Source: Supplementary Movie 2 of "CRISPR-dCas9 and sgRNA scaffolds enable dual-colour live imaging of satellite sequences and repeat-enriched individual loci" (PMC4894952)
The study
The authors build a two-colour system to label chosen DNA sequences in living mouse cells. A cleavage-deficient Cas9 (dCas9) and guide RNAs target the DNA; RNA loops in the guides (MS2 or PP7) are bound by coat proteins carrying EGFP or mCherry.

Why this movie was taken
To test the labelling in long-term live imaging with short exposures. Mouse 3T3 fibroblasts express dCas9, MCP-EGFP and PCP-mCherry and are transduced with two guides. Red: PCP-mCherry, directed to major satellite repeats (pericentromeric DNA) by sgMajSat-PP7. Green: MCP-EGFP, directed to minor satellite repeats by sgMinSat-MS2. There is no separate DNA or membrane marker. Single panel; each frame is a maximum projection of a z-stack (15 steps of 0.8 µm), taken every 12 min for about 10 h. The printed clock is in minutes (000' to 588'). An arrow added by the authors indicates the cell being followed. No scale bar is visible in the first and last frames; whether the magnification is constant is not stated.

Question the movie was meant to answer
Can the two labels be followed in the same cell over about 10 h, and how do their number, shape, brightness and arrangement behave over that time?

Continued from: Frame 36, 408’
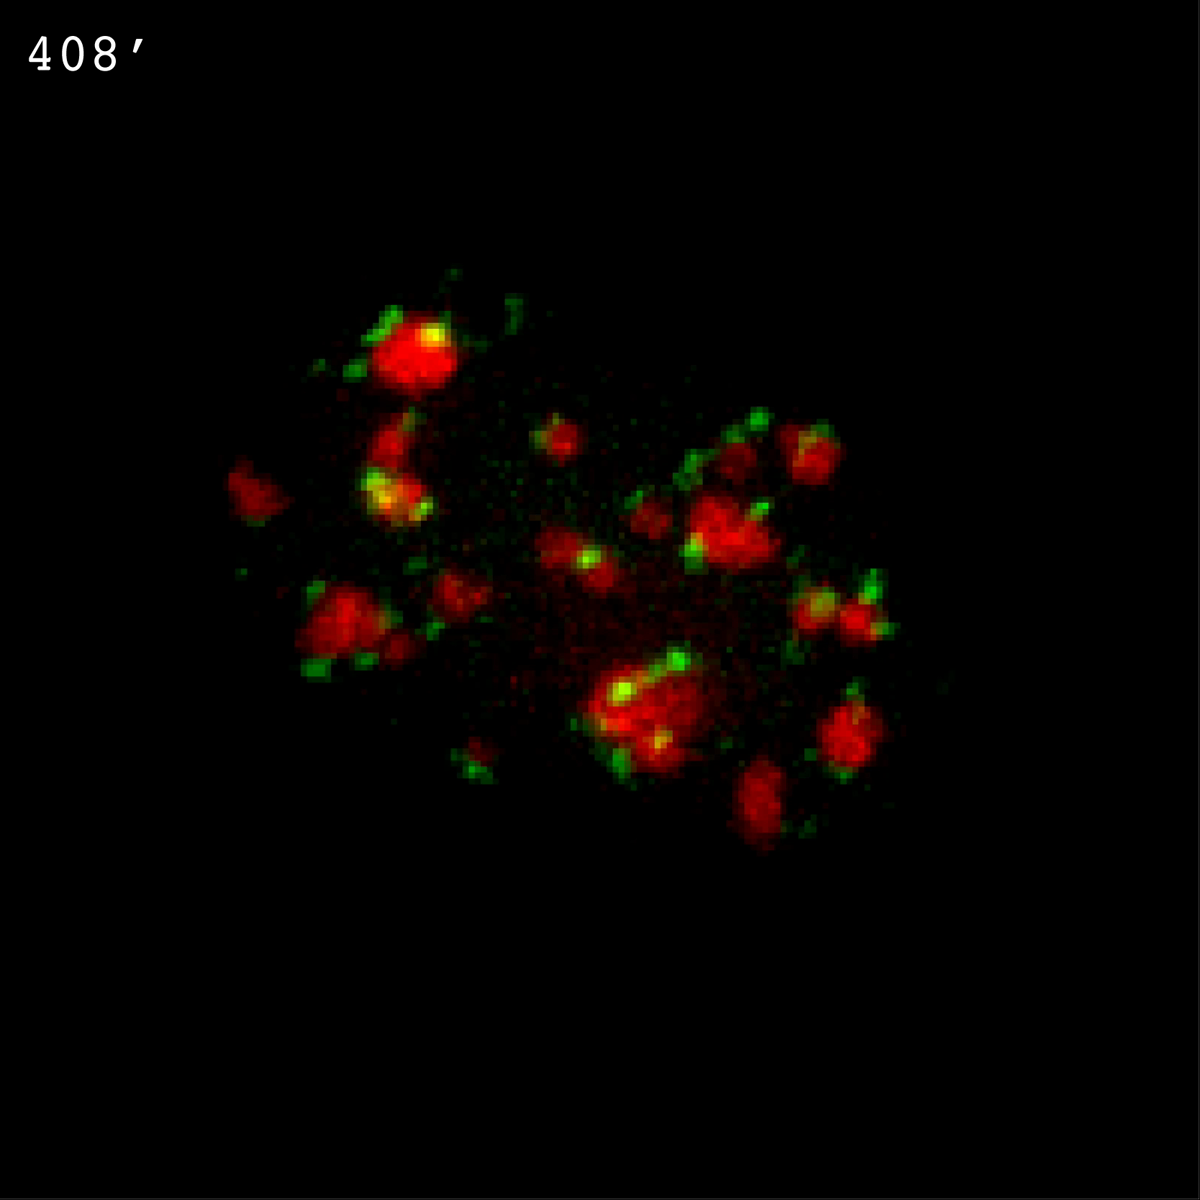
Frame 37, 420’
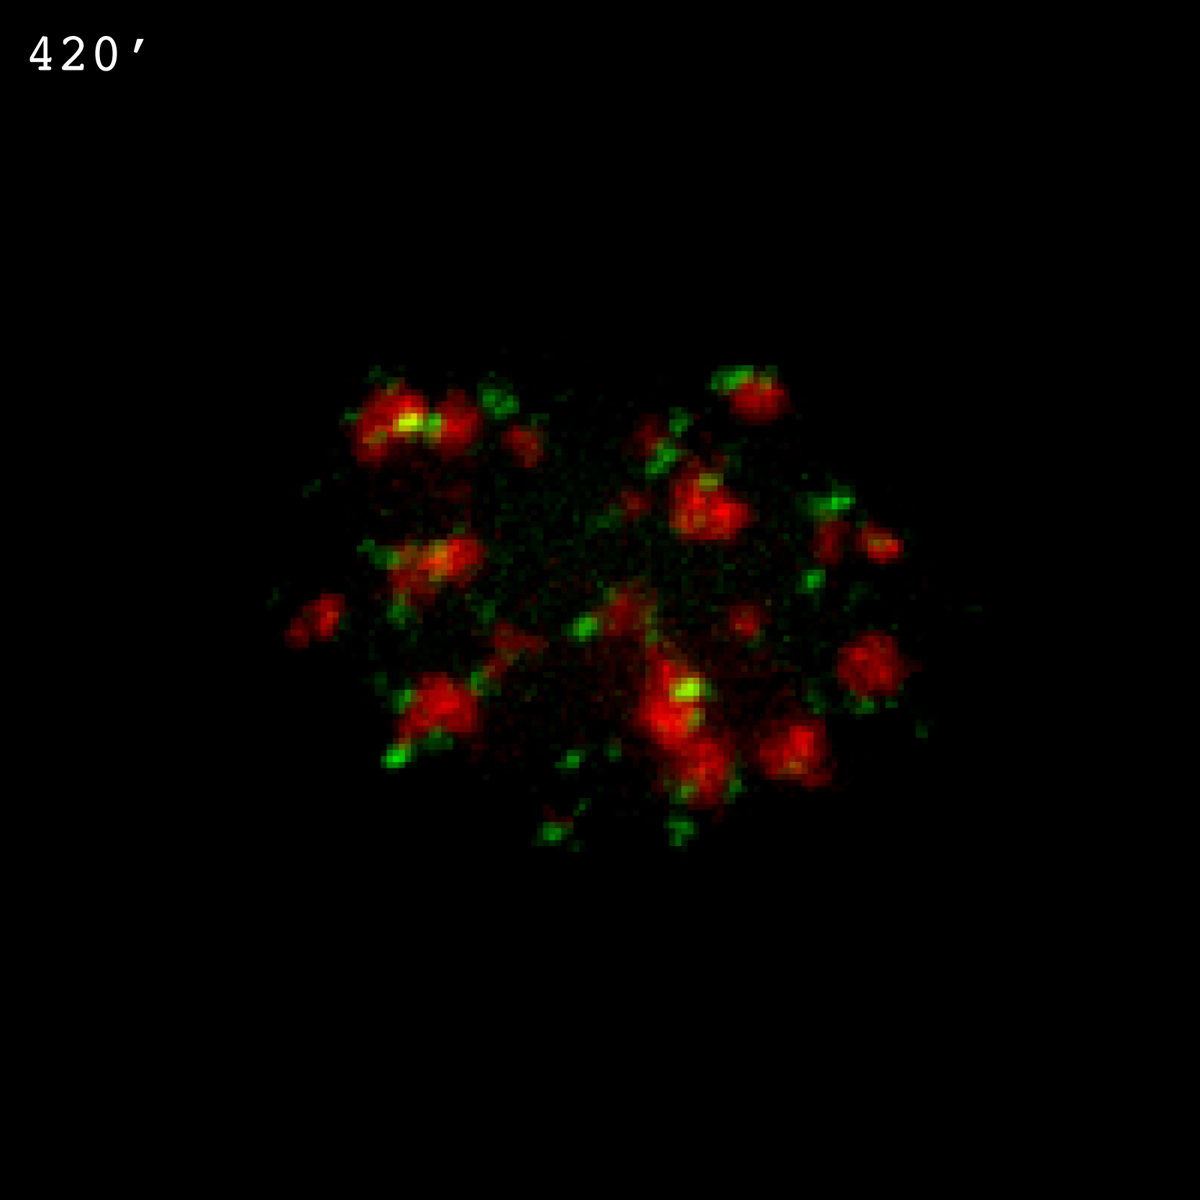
The image stamped 420' does not report the marked daughter's state at that time. Every PCP-mCherry body and MCP-EGFP focus lies as it did at 300', down to the two-lobed top cluster, the lower chain and the faint signal bridging the gap above it, apart from a tiny shared shift. No other pair of time points matches like this; even consecutive images differ in their small foci. Pericentromeres that kept exchanging neighbours for two hours would not all return to their former places within 12 min, so this is almost certainly the 300' image shown again.

The apparent counterclockwise swing, left-to-right shortening and regrouping since 408' therefore cannot be read as nuclear rotation, deformation or chromocentre remodelling. What the nucleus did in this step is unobserved, and the slow clockwise turn last seen at 408' is the latest motion the movie supports.

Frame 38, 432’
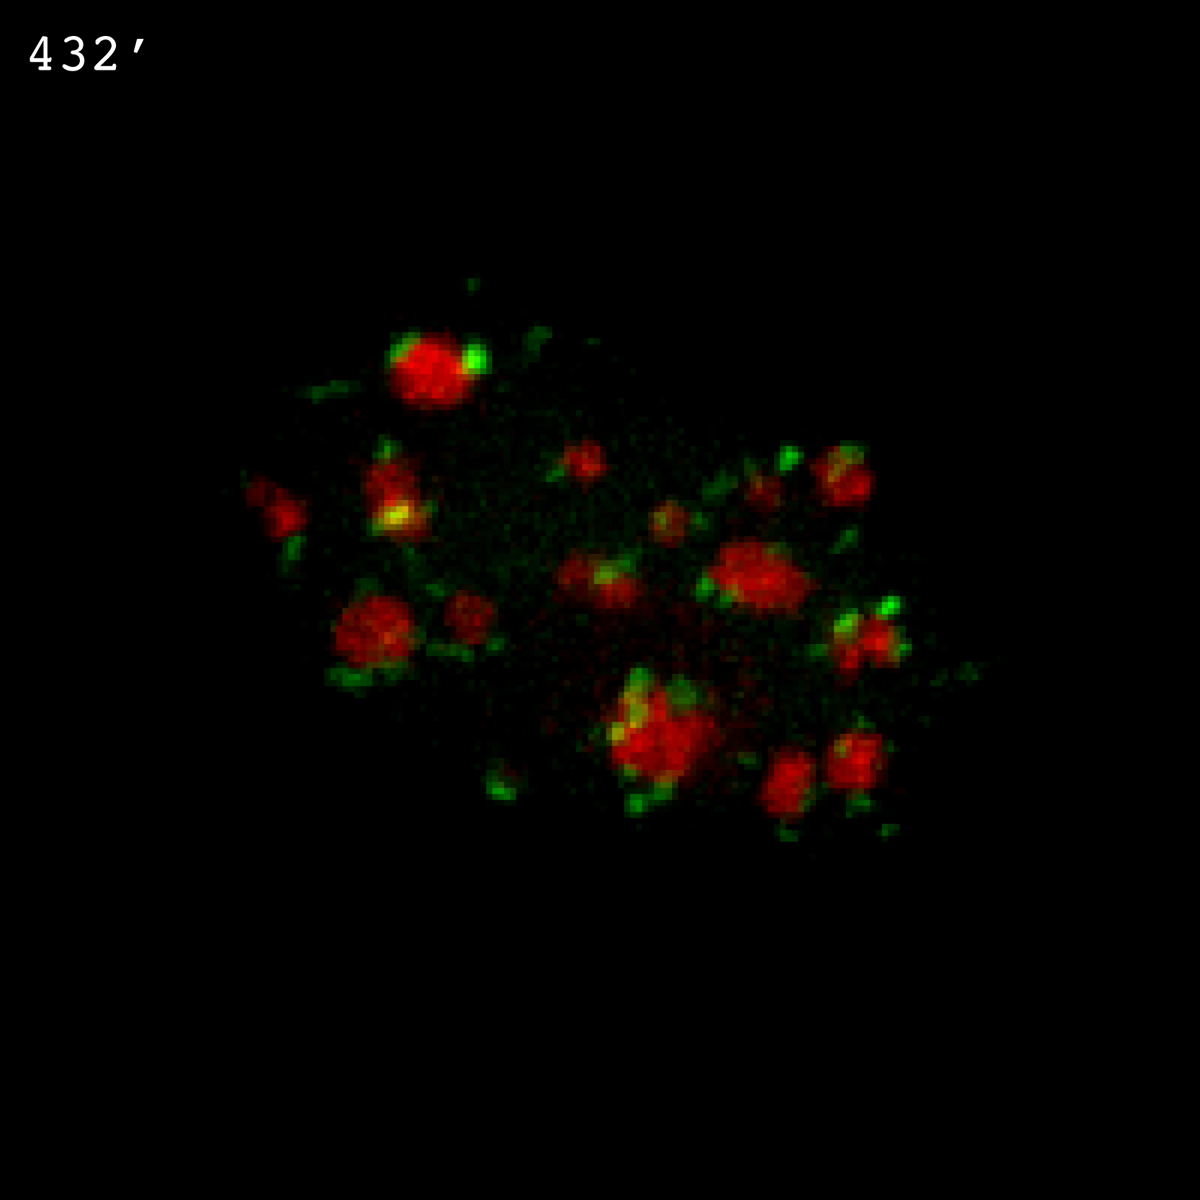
Over the 24 min since 408', the marked daughter's nucleus has barely turned. Its centromeres shift together by cell movement or stage drift, leaving a rotation of about 2° or less, and its length changes by only a percent or so. The slow clockwise turn that ran to 408' has therefore paused, with net pulling on the envelope probably near balance; because the 420' image repeats 300', a brief swing and return between would have been missed.

Some chromocentres keep their identity through this. The top PCP-mCherry body is still single and round, as it has been since 336', with MCP-EGFP foci at opposite edges. The large lower chromocentre remains one broad body, but the MCP-EGFP bar along its upper edge becomes a group of foci wrapping its sides, perhaps the same minor satellites seen at a new angle.

Neighbours still move relative to one another. The two lobes of the left body, stretched apart at 408', draw back together, while the right-hand and lower-right bodies close by about 30%. The central body stays two-lobed around its MCP-EGFP focus and clear of the lower chromocentre. Loose contacts moved by constrained diffusion would behave this way.

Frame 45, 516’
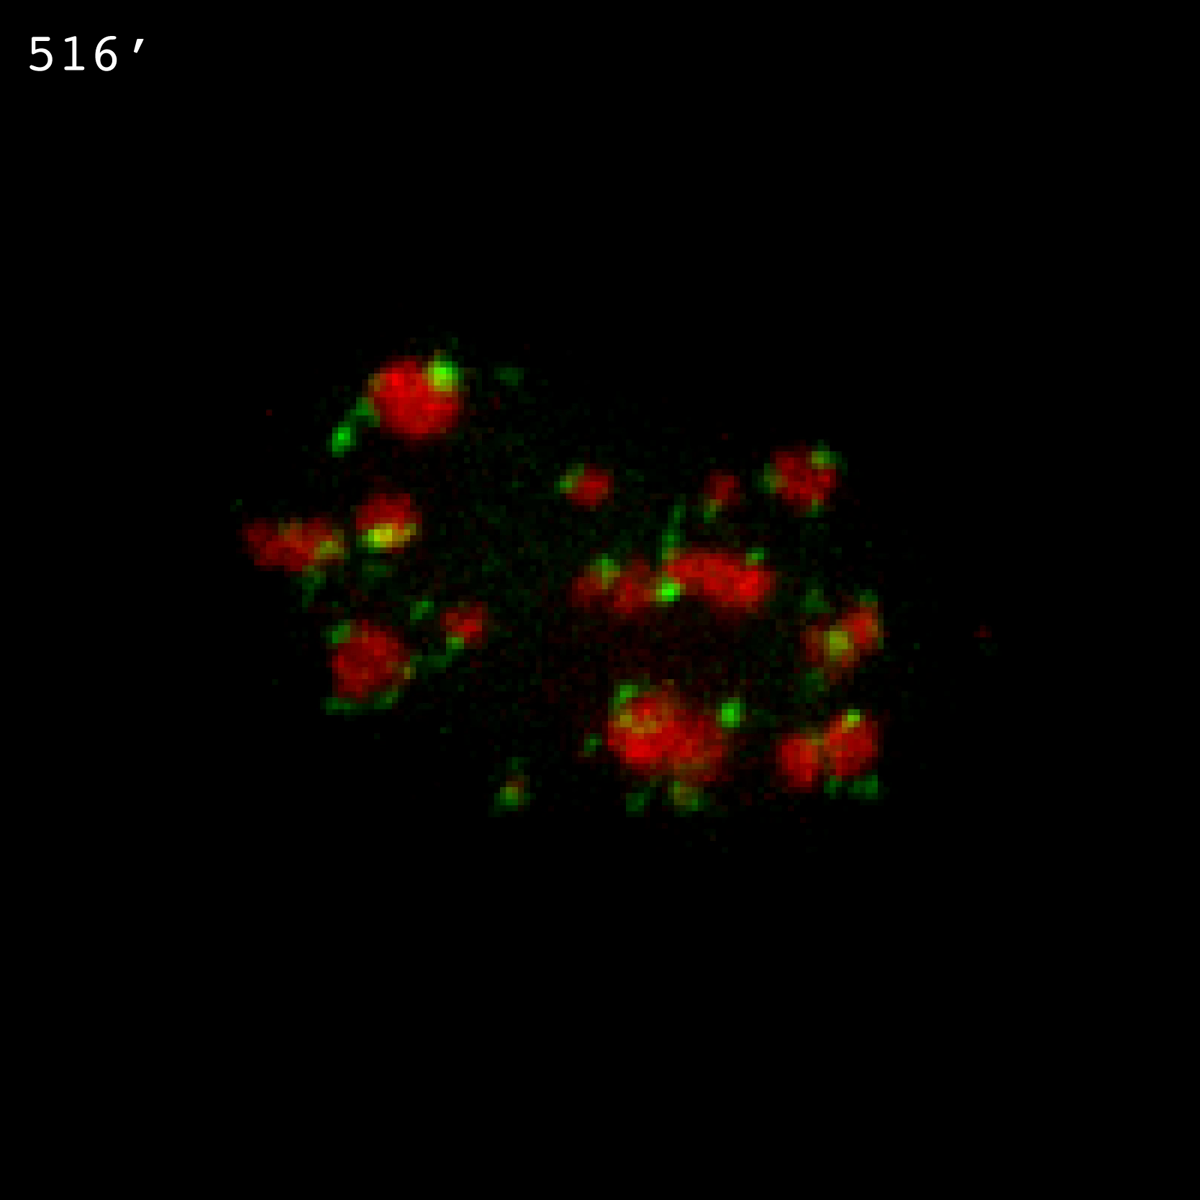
The marked daughter's nucleus stays quiet: after an initial counterclockwise turn of roughly 5°, it rocks by only a few degrees, without swings like the 15-20° ones around 276'. Cytoskeletal pulling is probably weaker or better balanced than in early G1.

Some pericentromeric clusters now look stable. The rounded top body has been single since 336', now about 180 min, and keeps a bright MCP-EGFP focus at its edge, favouring cohesive heterochromatin over chance overlap. The large lower chromocentre also holds together, though its lobes and dimmer side keep changing.

Elsewhere, neighbours still rearrange. One lobe of the left-hand body probably moves to the far-left body, which becomes longer and two-lobed. A small central PCP-mCherry body approaches the upper inner chromocentre, then can no longer be told apart; it may have joined or overlapped a neighbour. Only in the last step does the central body meet this chromocentre, at an existing MCP-EGFP focus, and the lower-right pair touch again, so neither contact is yet settled.

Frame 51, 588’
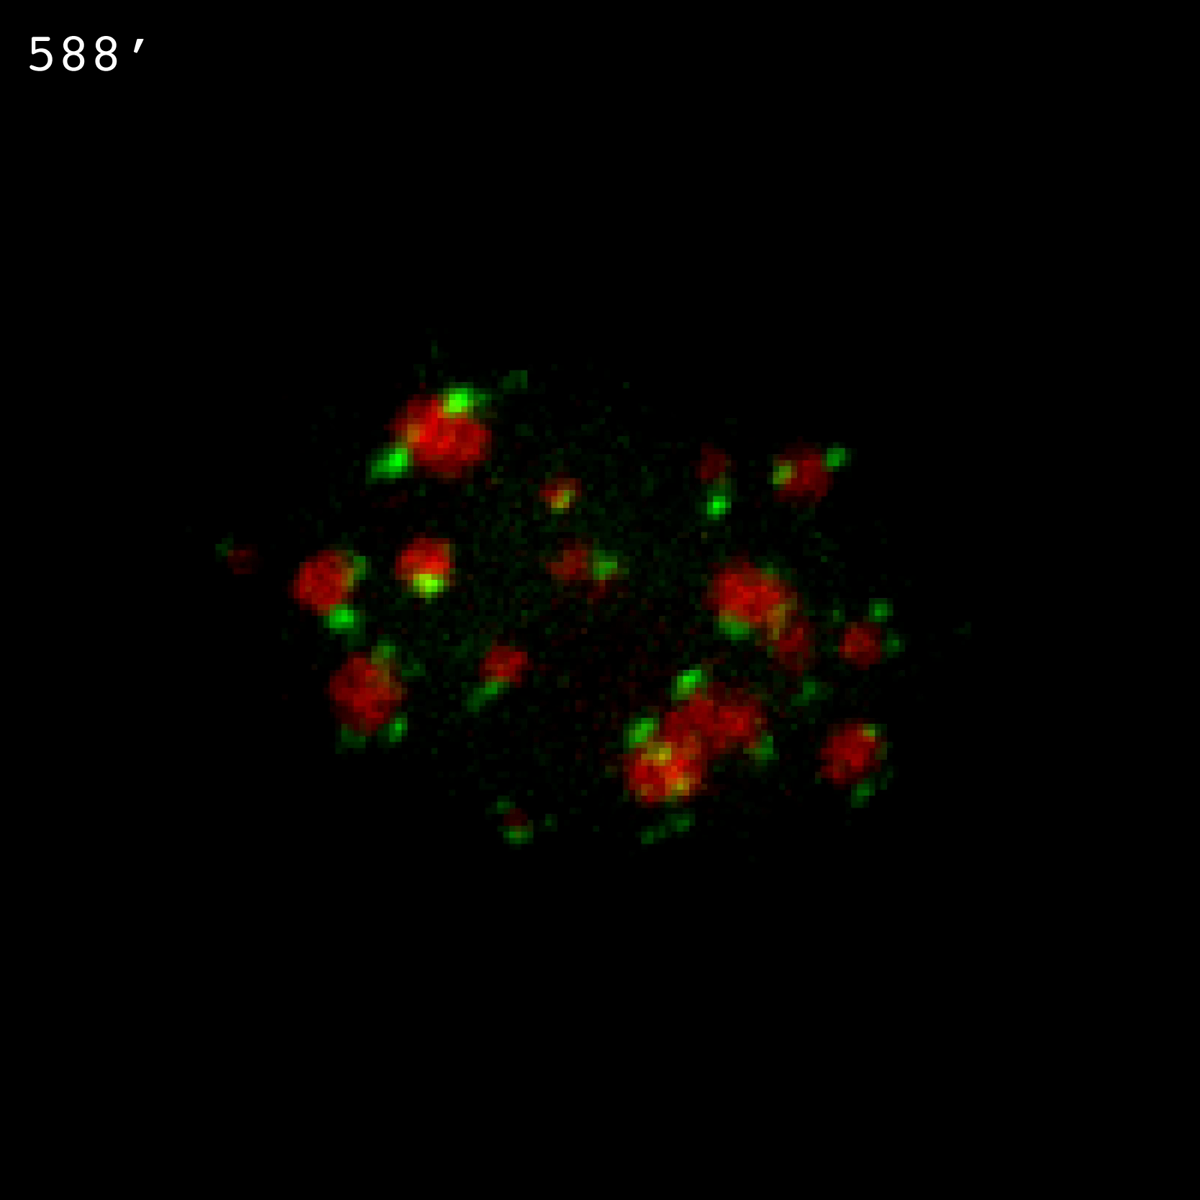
The marked daughter's nucleus stays quiet, with a slight net counterclockwise turn and a few percent shortening from left to right, while its pericentromeres exchange neighbours. The inner member of the lower-right PCP-mCherry pair parts from its partner by 552' and abuts the large lower chromocentre by 574'. The inner member of the right-hand pair travels separately and touches the upper inner chromocentre at 588'. Constrained diffusion followed by heterochromatin adhesion could explain this gathering, but neither contact has lasted long enough to call fusion.

Other contacts fail. The central body, touching the upper inner chromocentre at 516', separates by 528' and stays apart. The far-left body sheds a small outer body, so its lengthening in my last note was loose contact, not stable joining.

The top body remains single, now for about 250 min, with MCP-EGFP foci at its edges, supporting cohesion. Both labels remain recognisable to the end, through division and into the daughter's interphase, where the major satellite bodies, roughly fifteen, are about as few as in the mother.

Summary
In this mouse fibroblast, dCas9 marks two parts of the centromere: PCP-mCherry reports the pericentromeric major satellite, and MCP-EGFP the neighbouring minor satellite, where kinetochores normally form. From 000' to 084', the mother's nucleus spins counterclockwise through about one and a half turns while largely keeping its arrangement of roughly fifteen to twenty major satellite bodies, most edged by minor satellite foci. By 108', these have dispersed into several dozen and gathered on the spindle, probably at metaphase. Two centromere sets are separated by 120', and diffuse coat protein fills both daughter territories by 144', suggesting re-formed envelopes. The polarised layout left by anaphase loosens by 156'-180'. In the followed daughter, ragged major satellite patches at 204' become rounder, better separated bodies by 240'-252'. Its nucleus rocks back and forth by 15-20° per step, most strongly at 216'-288', then turns only slowly or by a few degrees from 300' to 588', while neighbouring pericentromeres meet and part. The top body is single from 336' to the end.

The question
Partly. Both labels can be followed through one mother and one daughter for 588', including division (108'-144'), without obvious lasting loss. Major satellite bodies number roughly fifteen to twenty at 000', several dozen in mitosis and early G1 (to 204'), and roughly fifteen by 384'-588', close to the mother's number. Shapes go from lobed to ragged to rounder, with minor satellite foci mostly at edges throughout (000', 300', 588'). Brightness fluctuates with focus and haze (372', 384'), so it is not quantified. Projection, the 12-min interval and the 180' magnification change leave fusions, individual identities and sizes uncertain. The image at 420' repeats 300' and says nothing about the cell then.

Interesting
First, the mother's nucleus turns up to about 140° in 12 min, always in one sense, before division (000'-084'), whereas the daughter's swings by 15-20° and reverses (216'-288'), then quietens. A change in motor loading of the envelope could explain this, since BICD2 recruits dynein to nuclear pores in G2 (PMC2850381). I am confident of the motion, not its cause. Faster three-dimensional imaging with lamina and centrosome markers, with and without BICD2 depletion or dominant-negative KASH, would test it.

Second, most pericentromere contacts are transient, yet the top body stays single for about 250 min. Lasting chromocentres may need time or satellite-bundling proteins such as HMGA1 (PMC5957525); their size and compaction did not need HP1 in other mouse fibroblasts (PMC7163299). Confidence is moderate, because overlap in depth can mimic contact. High-resolution 3D tracking, with and without HMGA1 or HP1, would help.

Third, a paired focus lies between the separating sets at 120'. It could be a lagging chromosome from faulty kinetochore attachment, perhaps worsened by dCas9 on satellites. Confidence is low from one division. Lagging and micronucleus rates could be compared with non-targeting guides, alongside kinetochore staining.

